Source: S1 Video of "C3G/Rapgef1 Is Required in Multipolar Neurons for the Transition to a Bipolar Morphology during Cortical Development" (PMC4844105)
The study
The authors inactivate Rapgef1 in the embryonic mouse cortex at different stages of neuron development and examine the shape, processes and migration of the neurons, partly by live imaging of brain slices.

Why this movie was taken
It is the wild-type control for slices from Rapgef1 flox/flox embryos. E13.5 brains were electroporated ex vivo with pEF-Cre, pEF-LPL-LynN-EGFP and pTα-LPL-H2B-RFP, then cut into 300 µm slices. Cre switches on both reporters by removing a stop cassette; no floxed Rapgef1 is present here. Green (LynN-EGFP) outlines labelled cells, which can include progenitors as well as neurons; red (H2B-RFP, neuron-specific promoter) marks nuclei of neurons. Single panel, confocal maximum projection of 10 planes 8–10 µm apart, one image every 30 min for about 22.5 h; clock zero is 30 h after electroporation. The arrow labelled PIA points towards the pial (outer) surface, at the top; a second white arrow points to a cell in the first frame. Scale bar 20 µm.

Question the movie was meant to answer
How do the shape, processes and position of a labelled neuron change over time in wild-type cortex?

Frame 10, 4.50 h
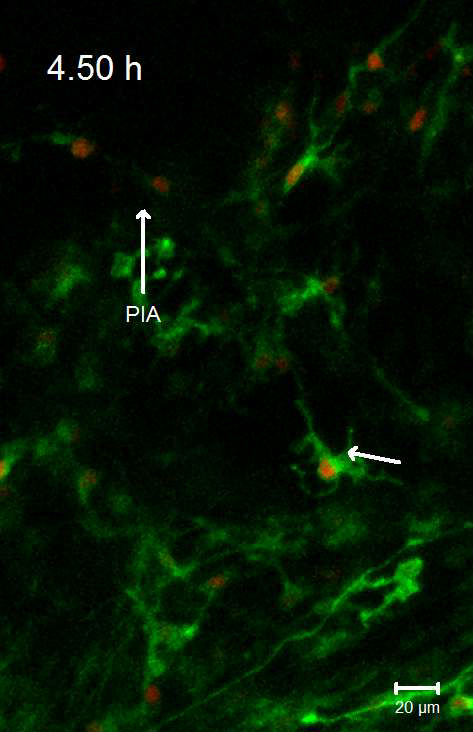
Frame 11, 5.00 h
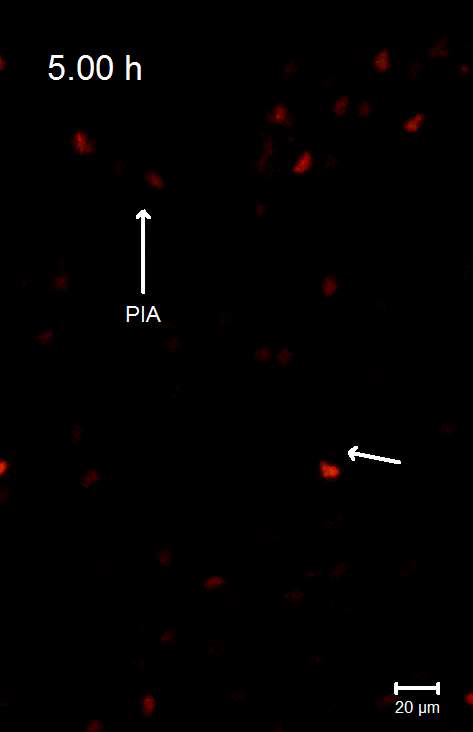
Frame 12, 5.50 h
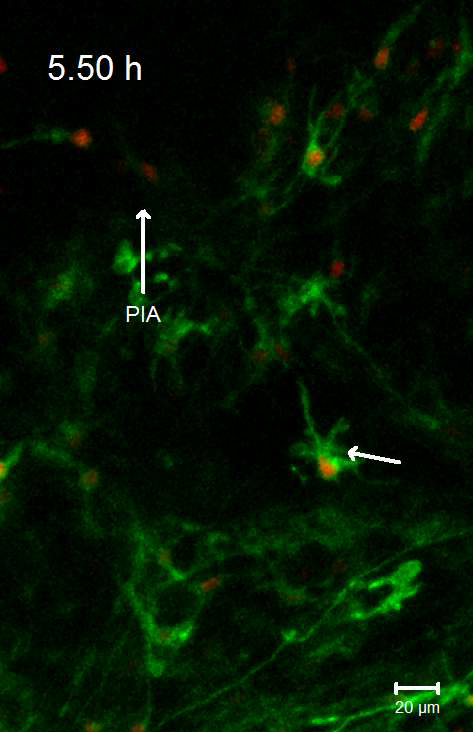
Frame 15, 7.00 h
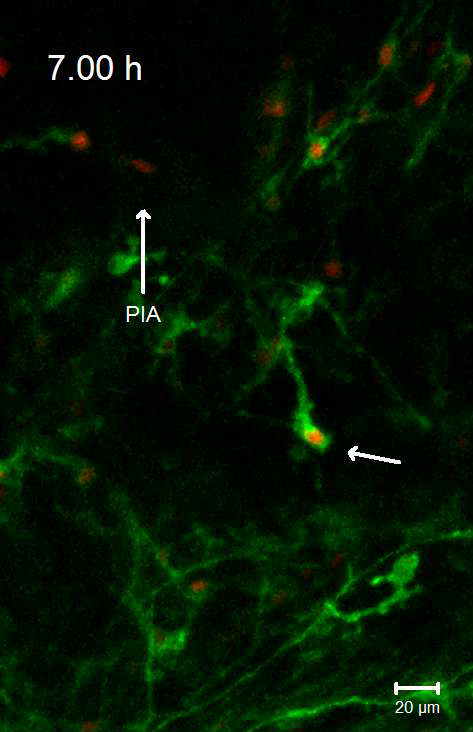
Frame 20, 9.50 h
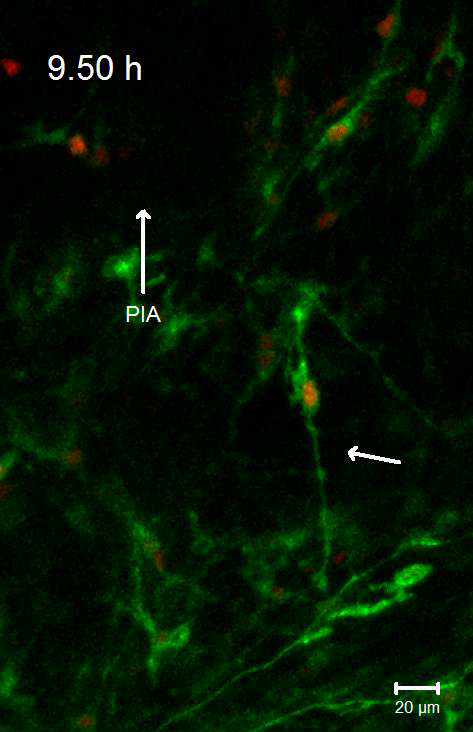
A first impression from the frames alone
A neighbour neuron leaves the leading-tip zone, moves outward, then returns toward the same zone. The notes treat an outward-moving nucleus (5-9.5 h) and an inward-moving one (after 18.5 h) as separate events. Followed across the sheets, they look like one cell. It sits among the neighbours at 3.5-5 h and leaves outward as the arrowed neuron's process reaches that zone. It goes roughly 40 µm pia-ward by 16-17 h, then elongates and returns roughly 20-25 µm inward by 22.5 h, when a strand links it to the arrowed tuft. The track is seen but has gaps and little membrane label. Possible causes, all inferred: contact-dependent departure and re-attraction, a persistent process anchored at the tuft that pulls the nucleus back, or two nuclei exchanged in projection. Cortical neurons are usually described as moving outward with pauses, so a long round trip would be unusual.

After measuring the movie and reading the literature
One neuron's nucleus moves outward, then part-way back
In one slice of embryonic mouse cortex, the nucleus of one faintly outlined young neuron moved about 40 µm towards the brain surface and later about 15 µm back inwards and sideways, and the visible timing speaks against a neighbouring neuron having pushed it away or pulled it back.

The first reader suspected that an outward-moving red nucleus and a later inward-moving one were the same cell. In projection they are: one nucleus, in one movie, can be followed through all 46 frames, and its red signal rises without the jump a swap would give. No z-stack is available, so identity in depth is untested, and no other movie gives a clear repeat (0 of 3).

The nucleus rests for 5 h over a bright green mass, leaves in steps of 8-9 µm per half hour, pauses, reaches its outermost point near 17 h, and then moves inward, mostly at 19.5-21 h, while becoming elongated. The outward leg is 40.6 µm. The inward leg is 22.9 µm, only 15.7 µm of it radial, and it ends 28.8 µm from the start and about 24 µm from the tuft. It is a partial return, not a round trip. Local tissue around it moved about 4 px inward while it moved 37 px, so drift explains little. Against that, several nuclei further right also move inward and left, and one moves to the tuft.

The proposed causes do not fit the order of events. The nucleus leaves when the arrowed neuron's process is about 40 µm short; the process joins the green mass an hour or more later. A faint earlier thread keeps dim contact open. The strand stays at least 17 µm from the nucleus until 21.5 h and appears to reach it at 22-22.5 h, after the inward move; at the strictest threshold it stays 13 µm short even then. A process too dim to see remains possible, because this cell shows little membrane label.

As the nucleus leaves, the green mass stays behind, so they probably belong to different cells. The simplest account, inferred, is a weakly labelled young neuron moving irregularly. Reviews describe young cortical neurons moving sideways, up and down and changing direction. One slice study found control neurons highly directional, which counts against reversal being common. What is left as new is one measured example.

The source paper follows the arrowed neuron's axon and leading process; Fig 7, S8 Fig, Methods and legends do not report this nucleus. Interest is low. The original z-stack, and more wild-type movies with enough labelled nuclei, would be needed to say anything about cause or frequency.

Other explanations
1. Contact-triggered departure, about 5%. Test: where is the arrowed neuron's process when the nucleus leaves (5-5.5 h)? Its thresholded top is at y 384-392, about 40 µm short; it joins the green mass at 6.5-7 h (frame 14 at threshold 35, frame 15 at 45 and 55; the join is intermittent later). Against my reading: a faint thread between the neighbouring pair and the arrowed cell at 3.5-4.5 h allows earlier dim contact. One event, so no cause can be tested.
2. The strand pulls the nucleus back, about 5%. Test: is the strand attached before the move? Tuft-connected green stays 17-32 µm from the nucleus centre in frames 38-44, at all three thresholds; it reaches the nucleus at frame 45 (threshold 40), frame 46 (threshold 50), and stays 13 µm short at threshold 60. The nucleus moves only 4 px after frame 43. So move first, bridge later. Against: the bridge depends on threshold, and a dimmer process, present in this poorly labelled cell, cannot be excluded.
3. Tissue flow as main cause of the return, about 5-8%. Local green shift (+4,-3) against target (+37,-37). Against: inward-left drift of right-side nuclei and unknown depth.
4. Two nuclei exchanged in projection, about 5%: argued against by continuity, not excluded without z.
5. Tangentially migrating interneuron, few per cent; no marker.
6. Nucleus leaving its own bright soma, <2%.

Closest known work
Nearest: PMC4231986 (opened, passages), review: multipolar neurons change direction often and move sideways, up towards the pia or down towards the ventricle. Same: outward and inward movement of young projection neurons. Left as new: only one measured example, about 40 µm out and 15 µm radially back within 22.5 h; here the cell shape is unknown.
PMC4389351 (opened, passages), review: unsteady soma movement, transient thick processes used to change direction, saltatory locomotion. Differs: no measured round trip in the passages read.
PMC10939316 (opened, passages): E16 slice time-lapse; control neurons highly directional towards the pia, which speaks against reversal being common, although their model uses a 65% pial bias. Differs in age and reports populations.
PMC10797208 (opened, passages): tracking protocol with drift removal; method only.

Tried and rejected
The first two automated round-trip counts missed the target because it apparently split into two peaks at frame 41; discarded, including 26 hits in crowded S4. A broader filter recovered the target, but the second S1 hit changed with settings and is an ambiguous merge. Tuft-box registration mixes drift with cell growth; replaced by block matching around the target. My earlier figure of 20 µm or more for the strand gap was too large: it is 17 µm at the lowest threshold. Frame 11 is red only and was left out of green measurements. Eight searches found no paper with this exact event; older reports of ventricle-directed movement are recalled but were not opened.

